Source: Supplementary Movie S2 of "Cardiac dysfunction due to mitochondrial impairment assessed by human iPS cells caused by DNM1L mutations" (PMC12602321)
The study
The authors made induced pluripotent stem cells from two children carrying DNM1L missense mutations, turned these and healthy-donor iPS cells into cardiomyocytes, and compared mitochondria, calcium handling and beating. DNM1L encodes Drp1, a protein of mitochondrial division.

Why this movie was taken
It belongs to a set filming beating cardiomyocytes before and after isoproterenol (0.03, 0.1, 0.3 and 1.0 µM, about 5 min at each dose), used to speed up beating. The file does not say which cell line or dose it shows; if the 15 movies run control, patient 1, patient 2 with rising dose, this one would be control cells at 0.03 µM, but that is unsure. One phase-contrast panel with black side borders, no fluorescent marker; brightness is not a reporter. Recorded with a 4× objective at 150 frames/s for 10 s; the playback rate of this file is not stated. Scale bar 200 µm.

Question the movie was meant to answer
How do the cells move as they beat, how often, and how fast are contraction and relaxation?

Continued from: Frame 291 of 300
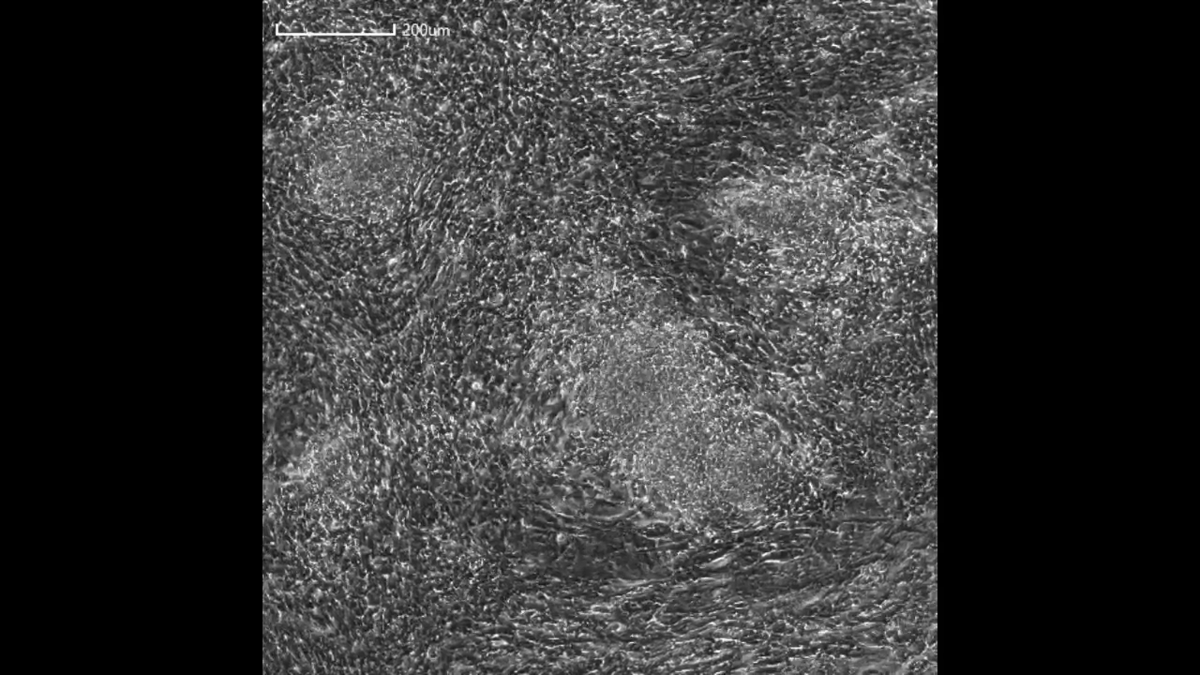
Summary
These iPS-derived cardiomyocytes beat spontaneously. In such cells, pacemaking currents bring the membrane to threshold, calcium release lets myosin pull on actin, and SERCA and sodium-calcium exchange then lower calcium so that crossbridges detach. Times below assume that the 300 frames span 10 s.

The movie opened with the tissue contracted, and it relaxed by about frame 7 (0.2 s). Eight twitches followed, starting near frames 32, 66, 100, 134, 167, 201, 235 and 269 (about 1.0 to 8.9 s). Each lasted about 0.3 s (0.2 s at half height), followed by about 0.8 s of mechanical rest, with no extra beats.

Cells on both sides of the central mound were drawn toward it at each beat and returned to the same place within about 0.1 µm. Mounds and aligned bands kept their arrangement, so the deformation was reversible.

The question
The movie answers how the cells move and how often, and gives approximate speeds. Cells in the strip beside the central mound move up to 9.6 µm toward and along its flank, and cells on the opposite side move about 9 µm toward it, while the mounds move less than 2 µm; compare frames 1, 138 and 240 (contracted) with 16 and 291 (resting). Onsets are 33.9 frames apart, or 53 beats per minute.

In the most mobile areas, shortening and relaxation each pass from 10% to 90% in about 0.1 s, relaxation being equal or slightly slower (about 0.09–0.11 and 0.10–0.13 s). Peak speeds are about 80–110 µm/s inward and 70–100 µm/s outward. The original 150 frames/s recording is needed for exact peaks.

Movies S1 to S5 show this same field, and S6 shows another culture, which supports reading S1 as before the drug and this movie as 0.03 µM isoproterenol, though the files do not say so. S1 beats at 49 per minute with nearly the same reach and speeds, so a first dose would have raised the rate by about 9%. The cell line and any Drp1 effect cannot be judged from this movie.

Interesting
1. The faster rate came from a shorter pause, not a shorter twitch. Twitches at half height lasted about 0.18 s in S1 and 0.21 s here, and intervals became more even (35–39 frames, then 33.5–34). S3, S4 and S5 beat at about 142, 137 and 120 per minute. If these are rising doses, the main step falls between 0.03 and 0.1 µM. Elsewhere half-maximal effects were near 18 nM for iPS-cardiomyocyte beating rate (PMC11190318) and 73 nM for HCN current (PMC8245366). The rates are firm, the dose order is inferred, and this is one field. Replicate wells, a vehicle series and HCN block with ivabradine would test it.

2. The most mobile cells are probably carried more than they shorten. At peak, tissue area shrinks by up to about 7% in crescents bordering the central mound, while the sheet behind the strip stretches by about 3% and the mound interior changes little. The mound may be a stiff anchor, with the strongest shortening at its margins. The movement is clear and the interpretation is a guess, since movement in depth is unseen. Traction force microscopy and staining for troponin and stromal cells would help.

3. Relaxation nearly mirrors contraction, then ends in a slight tail of a few tenths of a micrometre. In similar sheets, fast relaxation has been linked to SERCA and a slow phase to sodium-calcium exchange (PMC7511828). Here elastic recoil may also contribute, and video compression could produce part of the tail. Calcium imaging alongside motion, with partial SERCA inhibition, would separate these.

